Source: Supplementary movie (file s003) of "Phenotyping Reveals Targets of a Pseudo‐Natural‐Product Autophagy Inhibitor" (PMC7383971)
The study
The authors synthesise compounds that fuse Cinchona alkaloid and indole fragments, screen them in cell-based assays including autophagy assays, and examine how one of them, azaquindole-1, acts in cells.

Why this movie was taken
It belongs to the live-imaging assay of autophagosome initiation. Hek293A cells stably expressing EGFP-WIPI2b (shown in grey) are placed in EBSS, a starvation medium used to induce autophagy, with or without azaquindole-1. WIPI2b is recruited to autophagosome initiation sites in a PI3P-dependent way, so bright foci report such sites. The file does not say which treatment this movie shows; it is unsure whether it is EBSS alone or EBSS with a compound. Left panel: raw images. Right panel: the same images with foci picked by spot-detection software marked red. One image every 15 s for 1 h (241 frames); printed clock in h:min:s. A scale bar is drawn; its length is not stated for the movie (10 µm in the related figure).

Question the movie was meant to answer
Do EGFP-WIPI2b foci appear during 1 h under this treatment, and if so how many, when and where?

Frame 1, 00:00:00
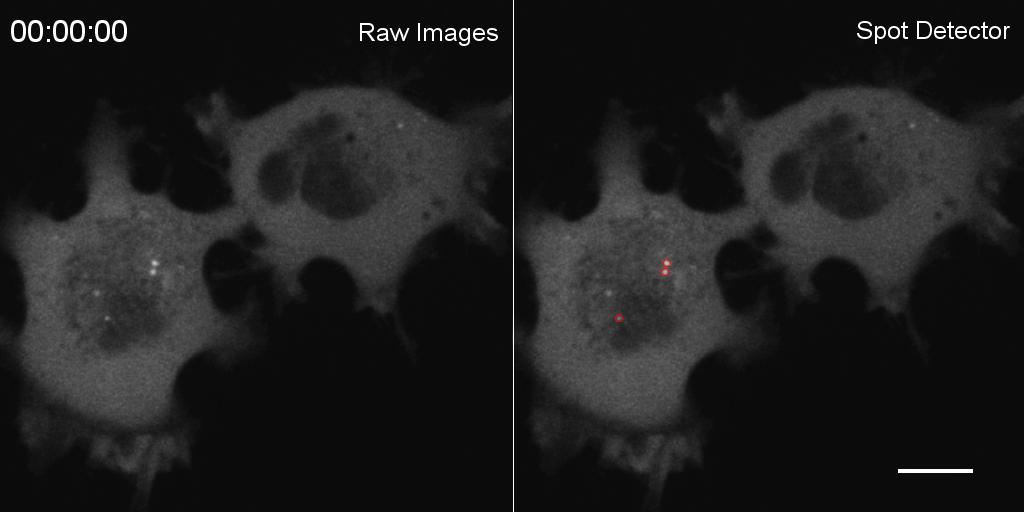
Two Hek293A cells hold most of their EGFP-WIPI2b as a soluble reserve: the reporter fills the cytoplasm evenly and is weaker over the nuclei, and small rounded compartments in the upper cell exclude it. From other work, amino acid withdrawal in EBSS lowers mTORC1 activity and releases the ULK1 complex. This activates the lipid kinase VPS34, which makes PI3P on ER-associated membranes. WIPI2b binds that PI3P and recruits ATG16L1, so that LC3 can be attached to the growing phagophore. A focus therefore reports local PI3P and a probable initiation site, not a finished autophagosome. The hour of imaging tests whether such sites keep forming under this treatment; a compound that blocks PI3P production or WIPI2b recruitment should keep them scarce.

Initiation is sparse but not zero at the start. The lower cell has three detected foci, a close pair beside the nucleus and one over or next to its dim nuclear area, plus a fainter punctum that the software leaves out. The upper cell has only a weak, unmarked spot near its periphery. These few sites could be basal autophagy or an early starvation response, since the time already spent in EBSS is unknown. A single frame cannot show whether they are growing or dissolving.

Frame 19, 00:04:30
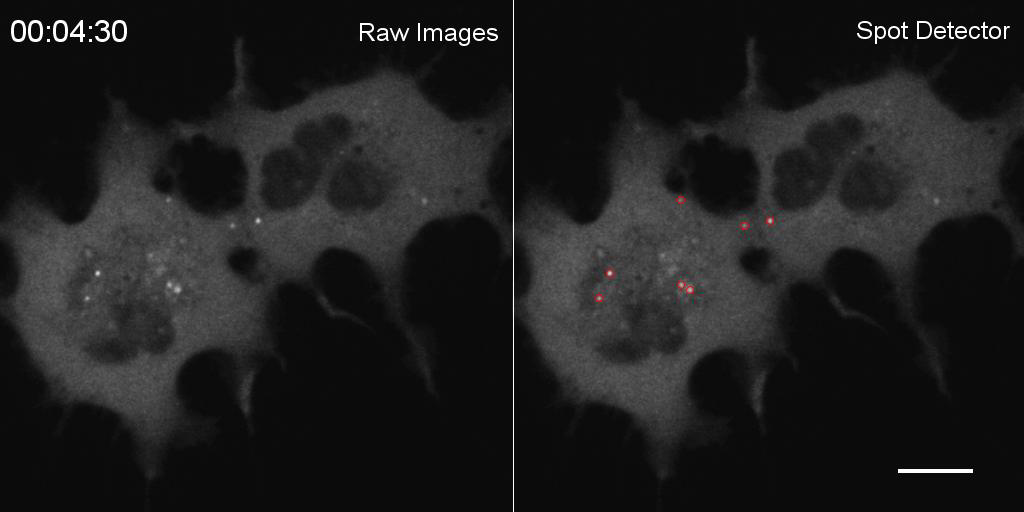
The cells are still making PI3P platforms that recruit WIPI2b, and these sites turn over within minutes. The focus over the lower cell's nuclear area brightens by 45 s, peaks near 1:00, is weaker at 2:15 and is gone by 3:00. That fits WIPI2b loading and then leaving as a phagophore matures or aborts, and is somewhat shorter than the residence of about 5 min reported on nascent autophagosomes in other starved cells [PMC5896254], although drift out of the focal plane could also end the signal. Beside the nucleus, foci keep appearing and dimming in one zone, which is probably an ER region where initiation recurs.

Detected sites in the field rise from three to about ten at 3:45, then fall to seven. The upper cell has three marked peripheral foci at 3:00 and none clearly its own now; two foci lie where the cells meet. Initiation is therefore not blocked so far, but a sustained rise is unproven and the treatment remains undecided.

The lower cell has also withdrawn the ruffled margin facing away from its neighbour to a narrow tip, and cytoplasm has filled much of the gap between the cells.

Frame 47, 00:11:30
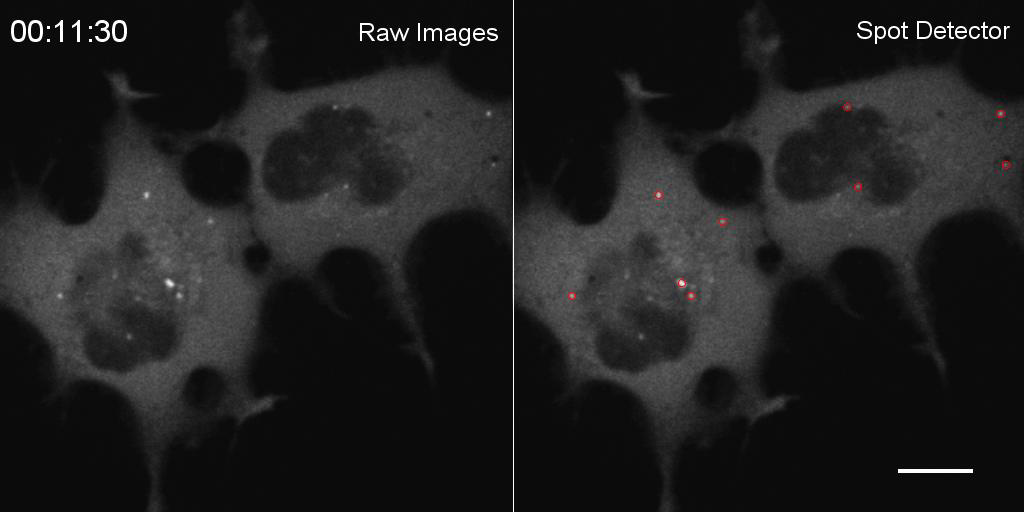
The cells keep starting new WIPI2b sites about as fast as old ones disappear, so starvation-type initiation continues without building up. Detected foci fall from seven to four at 5:45, reach eight at 6:45, fall to four at 10:15 and stand at nine now; this fluctuation weakens the idea of a sustained rise.

The lower cell still concentrates initiation beside its nucleus, where one small region loads WIPI2b twice. A focus peaks near 7:30 and dims by 8:30; another rises about 1 µm away, peaks near 10:45 and is fading now. Two successive platforms on the same ER region therefore fit better than one long-lived platform. A separate focus toward the cell's upper extension brightens from 9:15 to 10:30, then shifts by about 5 µm toward the outer side and partly back by 11:30. It probably marks a mobile PI3P membrane rather than a site loading and unloading in place.

The upper cell now has four detected foci, two at the nuclear edge and two peripheral. Its faint puncta beside the nucleus at 10:15 mostly escaped detection, so counts probably miss weak recruitment. Continued focus formation argues against complete blockade but does not identify the treatment.

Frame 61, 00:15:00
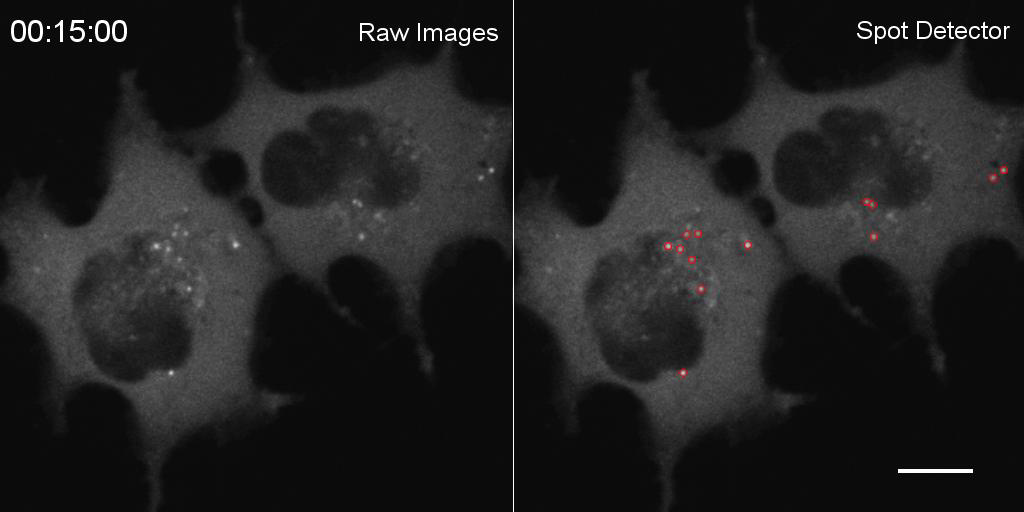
The cells are starting more WIPI2b sites beside their nuclei, while individual sites still load and unload within minutes. Detected foci go from nine to six at 13:15, eleven at 13:45, eight at 14:30 and thirteen now, the highest count sampled, though not yet a sustained rise.

In the lower cell, the second bright juxtanuclear site is lost by 12:45. Several smaller foci now cluster at the adjacent nuclear edge, probably as VPS34 makes PI3P at neighbouring ER sites. Nearer the cell contact, a focus is bright at 12:00–12:30 and gone by 13:00. A brighter one is seen nearby at 13:15, peaks by 13:30, draws out into a rod about 2.5 µm long at 14:15, splits into two pieces by 14:30 and is one weaker spot now. This sequence favours one PI3P membrane that elongates and divides over separate sites lighting up side by side. The two appearances could also be one membrane that left the focal plane and returned.

The upper cell also gains juxtanuclear foci and faint puncta. The lower nucleus now has a broader outline, so a focal shift may expose some sites. Initiation clearly remains active, whatever the treatment.

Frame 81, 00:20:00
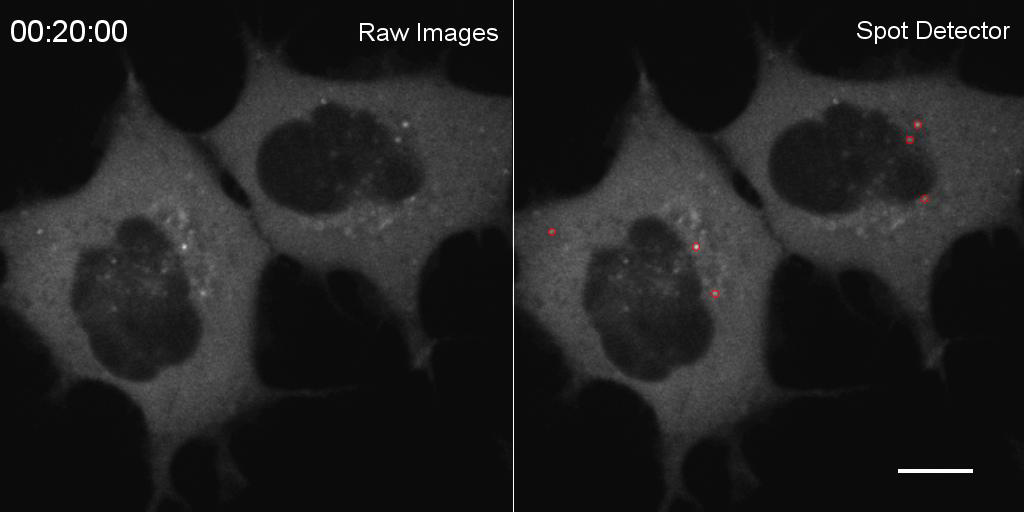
The cells now lose WIPI2b sites faster than they replace them, so the burst beside the nuclei proves transient. Detected foci hold at about 12 to 13 through 16:30, then go to 11, 9, 4 and 3 at 19:15 and recover to six. Falling local PI3P or WIPI2b release from maturing or aborted phagophores could explain this. Both nuclei also become more sharply outlined, so a focal shift may contribute.

The lower cell's juxtanuclear cluster fades to weak, mostly unmarked patches, with one brighter focus at the nuclear edge by 20:00. Between nucleus and cell contact, three different behaviours occur. A very bright focus at 16:15 reappears about 6 µm away at 16:30, probably the same membrane in rapid transport, shifts by steps through 17:00 and fades by 17:15. The older site near the contact brightens in place at 17:15–17:30, then fades. A third, separate focus appears toward the upper extension at 17:45, brightens by 18:15 and is faint at 19:15. The upper cell has no detected foci at 18:15, then three at its nuclear edge by 20:00, so initiation persists.

The rounded spaces beside the contact narrow into a slit along it, as expected of intercellular gaps that close as the cells press together.

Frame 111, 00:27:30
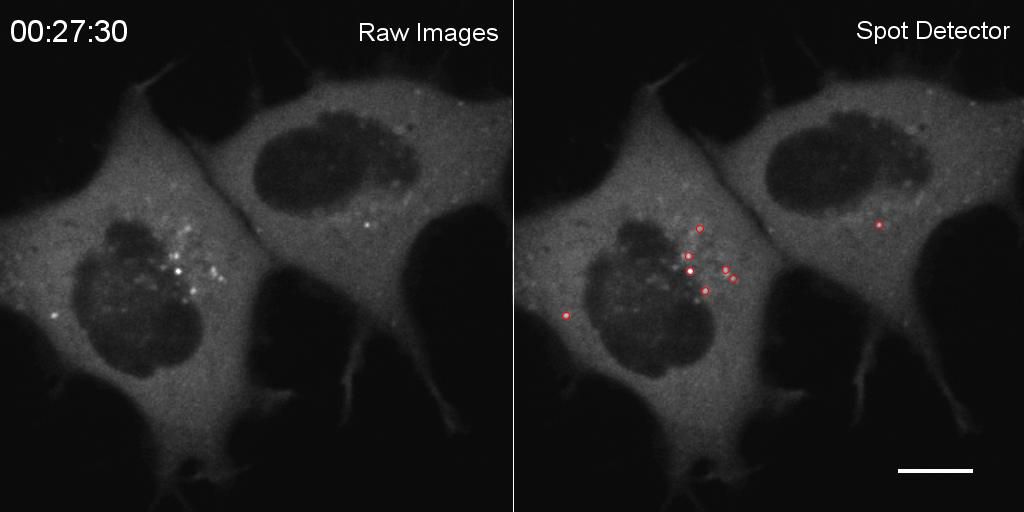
The lower cell launches a second, larger burst of WIPI2b recruitment in the same juxtanuclear zone, so initiation comes in waves rather than building steadily. Detected foci fall from six to a single one at 22:00 and two at 23:45, recover to about five at 25:00, jump to about 13 or 14 between 25:45 and 26:15, the highest so far, and drop to eight now. Around 25:00 a bright focus at the nuclear edge gains close neighbours, then many sites fill the cytoplasm toward the cell contact. Local VPS34 activity probably makes PI3P on adjoining ER membranes there, though one platform could also have split.

The nuclear outline changes little during the rise, making a focal shift a weaker explanation than before. The upper cell has only none to two detected foci, and its faint juxtanuclear puncta mostly fade, so the cells are not synchronized. It also draws in its lower margin, leaving slender processes, while the intercellular slit closes. Recruitment capacity persists at mid-hour, but the treatment remains unidentified.

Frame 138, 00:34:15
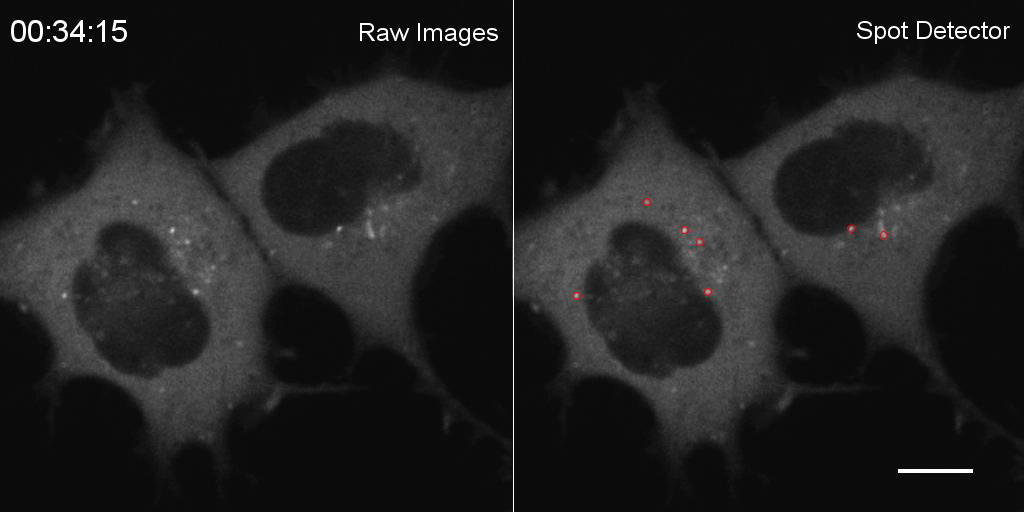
The lower cell's second wave of initiation subsides, then both cells begin a smaller round of WIPI2b recruitment. Detected foci hold at eight at 28:30, drop to four by 29:45, stay between two and five through 33:00, rise to about eight or nine at 33:15–33:30 and are seven now. The bright pair at the lower cell's nuclear edge has dimmed to a patch by 29:45, probably as PI3P is turned over or WIPI2b leaves maturing or aborted phagophores. Faint, mostly unmarked puncta persist there, and new foci appear among them by 33:00, suggesting the zone remains competent. A focus at this cell's margin by 31:00 shows recruitment is not confined to it.

The upper cell builds one elongated structure beside its nuclear indentation. Foci flicker there from 30:30, one becomes bright at 32:15–32:30, and by 33:00–33:45 the signal is a short rod that has grown into a patch now. That sequence suggests WIPI2b loading at one spot and then spreading along a single membrane, though several unresolved sites remain possible; only two foci are detected nearby.

The intercellular slit did not stay closed: part of it reopens as a rounded gap by 29:45 and closes again by now.

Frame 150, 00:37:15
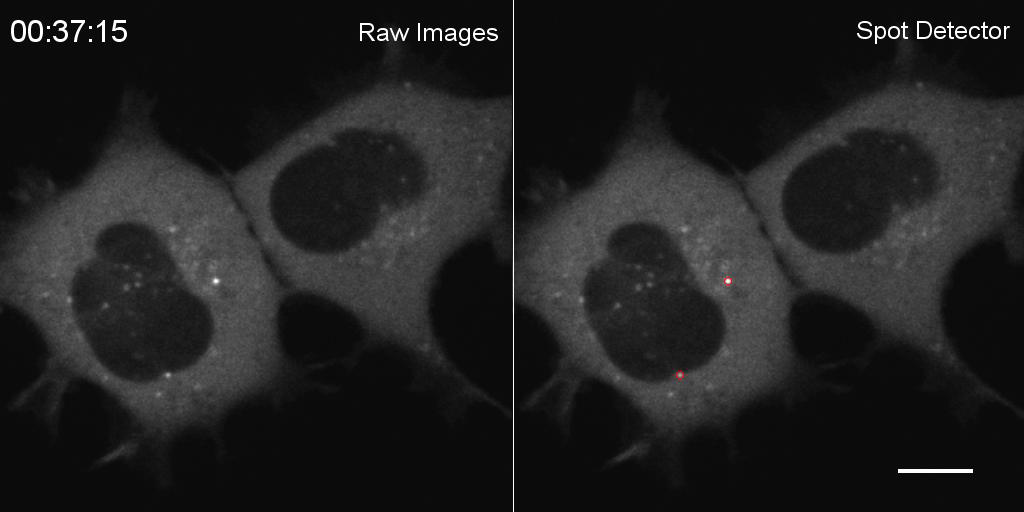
The small round of WIPI2b recruitment fades in both cells, and individual sites again load and unload within minutes. Detected foci hold at seven at 34:45, then fall to six, five, four, four and two now.

The upper cell's elongated patch lengthens into short linear and branched segments by 35:45, breaks into separate puncta by 36:15 and is only a faint haze now. That favours WIPI2b on a tubular or sheet-like membrane that then fragments or loses PI3P. Besides ER, this could be recycling endosomes, which bind WIPI2 in other work, so it need not be a phagophore. The detector largely misses it, so the falling count exaggerates the loss of recruitment.

The lower cell still starts sites: a focus at its inner nuclear edge brightens from 35:45 and is now the strongest, while one on the opposite edge peaks around 35:45–36:15 and dims. Unmarked puncta over its nucleus probably lie in a nuclear fold or in cytoplasm above or below it.

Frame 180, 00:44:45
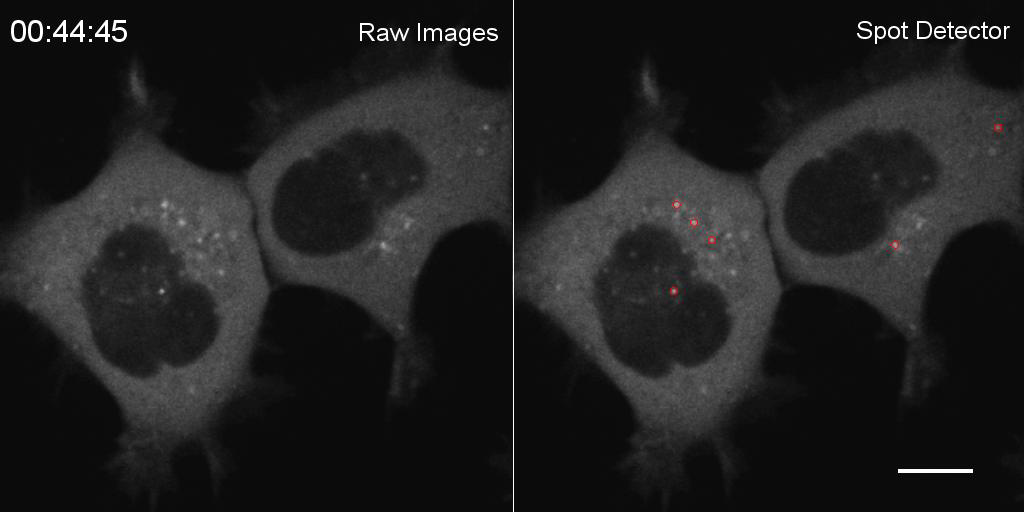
Both cells enter another round of WIPI2b recruitment, and the upper cell now contributes as much as the lower one. Detected foci rise from two to eight at 38:30, six, nine and about twelve at 42:15, then fall to seven and six now. The upper cell goes from none to six at 42:15 and back to two. Beside its nuclear indentation, the haze left by the elongated patch resolves into discrete foci by 39:45, so that membrane zone remains a recruitment site. This makes repeated initiation there more plausible, though endosomes are not excluded.

The lower cell loses its bright inner focus soon after 38:30. A different focus, at the pole of the nucleus and already detected at 37:15, keeps loading WIPI2b until about 39:15, then unloads and is barely above the cytoplasm by 41:00, showing unequal site lifetimes. Its old juxtanuclear zone refills from 42:15, and many puncta there now go unmarked, so the count overstates the decline.

The cells also withdraw the thin processes that enclosed the rounded gap, which opens by 43:30; the resulting shape change may shift some sites in or out of focus.

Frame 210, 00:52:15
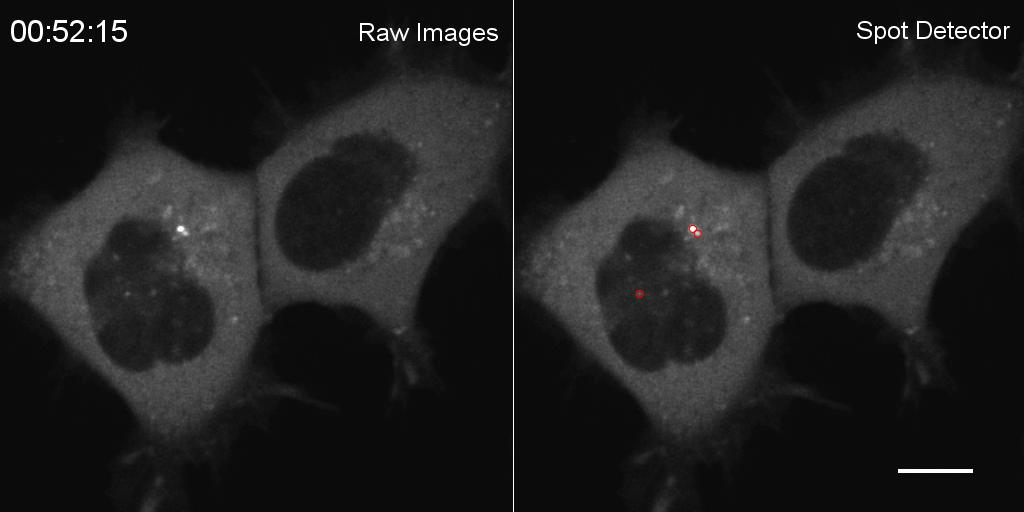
The cells' latest round of WIPI2b recruitment thins out, but the lower cell ends the interval by loading one juxtanuclear site very strongly. Detected foci dip to two or three around 45:15–45:45, recover to about five or six by 46:00–48:30, drop to four at 49:45 and 51:00 and to one at 51:30–51:45, and stand at three now. Many faint puncta go unmarked beside both nuclei, so weak recruitment continues.

Sites briefly move outward: the lower cell has a focus near the cell contact from 47:15 to 48:45, gone by 49:45, while the upper cell starts foci along its far nuclear edge. By 51:00 the upper cell has no detected foci, and its juxtanuclear puncta fade toward haze. At the lower cell's nuclear edge, one member of a faint pair brightens about threefold, almost steadily, from 50:30 to now, while a smaller neighbour becomes visible at its side at about 52:00. That course favours continued PI3P production and WIPI2b loading at one site over two membranes converging.

A faint line with puncta crosses the lower nucleus at 46:00, favouring a nuclear fold for those foci. Late-hour recruitment therefore remains possible, whatever the treatment.

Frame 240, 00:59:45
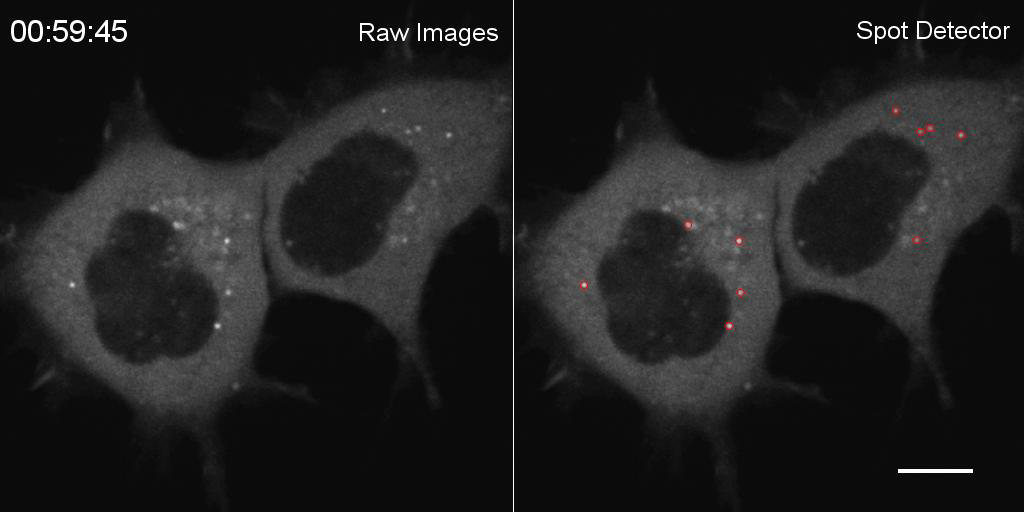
The cells pass through another burst of initiation and end the hour still making PI3P sites that recruit WIPI2b, now spread through the cytoplasm rather than mainly in the juxtanuclear zone. Detected foci rise from three to about a dozen at 53:15, in both cells, then fall to nine at 53:30, eight and four at 56:00, return to about eleven at 57:30, dip to four at 58:30 and reach ten now, five per cell.

The lower cell's intense focus stays at its peak through 54:30 beside a separate smaller one and fades away by 56:00, about 5 min after it became prominent, so unequal loading fits better than convergence. A focus returns near that nuclear edge by 57:00, peaks at 58:30 and is dimmer now, so this membrane region probably initiates repeatedly. Another bright focus appears at the cell margin at 54:45, travels inward by about 8 µm within 45 s and is gone by 55:45; that speed suggests a transported vesicle, perhaps a PI3P-bearing endosome, more than a fixed initiation site. The upper cell's newest foci lie beyond its nucleus, toward the far periphery.

The detector's count shows no lasting rise over the hour. Weaker cytoplasmic puncta, however, roughly double, from about nine per frame in the first ten minutes to nineteen in the last ten, most clearly in the upper cell. Early sharpening of focus may explain part of this, but the rise continues after the nuclear outlines have settled.

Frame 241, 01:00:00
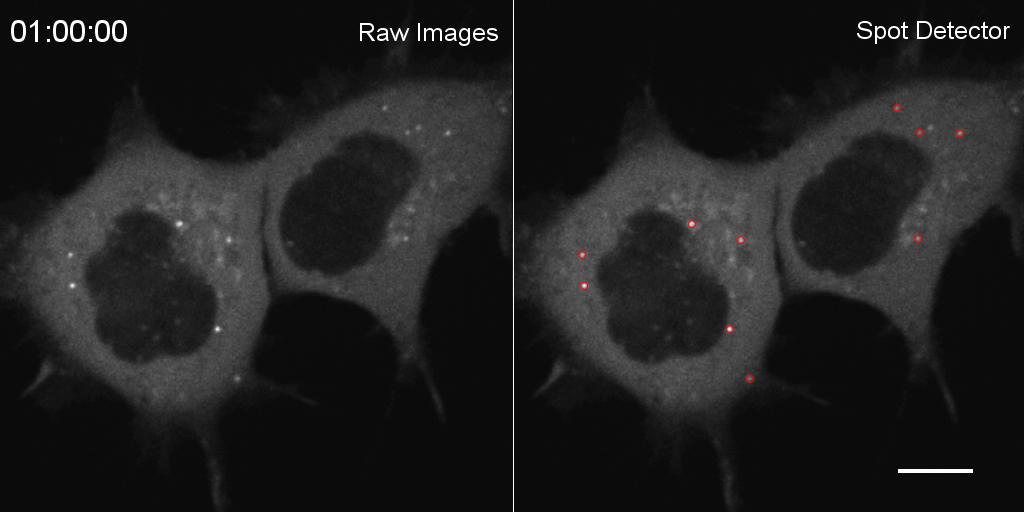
The cells end the hour with WIPI2b recruitment still active and, over these last 15 s, essentially in balance: ten foci are detected before and after, now six in the lower cell and four in the upper.

The lower cell gains a focus in the cytoplasm on the side of its nucleus away from the cell contact, close to one that persists, and one between nucleus and contact finishes fading. Loading and release took minutes at several earlier sites, so these quick changes probably include membranes moving through the focal plane as well as real WIPI2b exchange. The focus at the indented nuclear edge looks brighter again, so its earlier dimming did not mean that platform was finished.

The other count changes mostly reflect the detection threshold: the lower cell's marginal spot was already faintly present, and the upper cell's unmarked spot remains visible. PI3P-dependent initiation therefore probably persists to the end. In the companion recording of this assay no focus is detected at any time and dark vacuoles accumulate in the cytoplasm, so the present cells were most likely in EBSS alone, although neither file is labelled.

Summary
Amino acid withdrawal is known to release ULK1 and activate VPS34, which makes PI3P on ER-associated membranes; WIPI2b binds it and recruits the LC3-conjugation machinery. Here, two Hek293A cells keep most EGFP-WIPI2b soluble and load a small, changing fraction onto foci. Three foci are detected at 0:00, about ten at 3:45, thirteen around 15:00–16:30, and one at 22:00. The lower cell drives the largest wave, about fourteen foci at 26:15, mostly beside its nucleus. Further rounds follow near 33:30, 42:15, 53:15 and 57:30, and ten foci spread through the cytoplasm at 1:00:00. Many foci load and fade within minutes, as expected if phagophores mature or abort, though focal drift contributes; other work reports about 5 min of WIPI2 residence [PMC5896254]. A few bright foci travel several micrometres, and some elongate and split. The detected count does not climb over the hour, but weaker cytoplasmic puncta roughly double. Both cells also remodel their margins, and their nuclei become more sharply outlined, probably through changes in cell shape or focal plane.

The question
Largely answered. Foci appear throughout the hour: at least one is detected in every frame, usually four to nine across both cells (median six), with a range from one (22:00, 51:30–51:45) to about fourteen (26:15). They are present from 0:00, peak around 15:00–16:30, 25:45–26:15, 42:15 and 53:15, and persist at 1:00:00. Most form beside the nuclei, especially in the lower cell between nucleus and cell contact, with others at the periphery. The detector misses weak puncta and elongated structures, so counts are minimum estimates and not totals of initiation events. The companion recording of the assay has no detected focus in any frame while dark vacuoles multiply. VPS34 inhibition with another compound vacuolizes some cells within an hour [PMC8946653], so the companion is probably the compound-treated one and this movie most likely EBSS alone. This remains an inference, because neither file is labelled and each shows only a few cells.

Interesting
1. The lower cell's juxtanuclear zone refills repeatedly (15:00, 26:15, 42:15, 53:15). It could be a stable ER region primed for initiation, or a centrosomal or Golgi-linked membrane cluster. Recurrence is fairly certain, its identity is not. Test with ER, Golgi and centrosome markers in 3D imaging.

2. Some WIPI2b membranes change shape or travel. In the upper cell a bright focus at 32:15 becomes a rod by 33:00, branches by 35:45 and breaks into puncta by 36:15; in the lower cell a focus elongates and splits at 14:15–14:30, and another crosses about 8 µm in 45 s near 55:00. These could be recycling-endosome carriers, where WIPI2 also binds [PMC5896254], or extended phagophore precursors. The shape changes are fairly certain. Test with RAB11A, ATG16L1 and LC3 co-imaging, correlative electron microscopy and a VPS34 inhibitor.

3. Recruitment comes in waves, unsynchronized between cells at 26:15 but shared near 42:15 and 53:15; over the whole hour the two cells' counts are only weakly correlated. Feedback between ULK1/VPS34 and mTORC1 could produce pulses; random initiation or focal drift could too. Confidence is low with two cells. Test by tracking many cells volumetrically with an mTORC1 activity reporter.

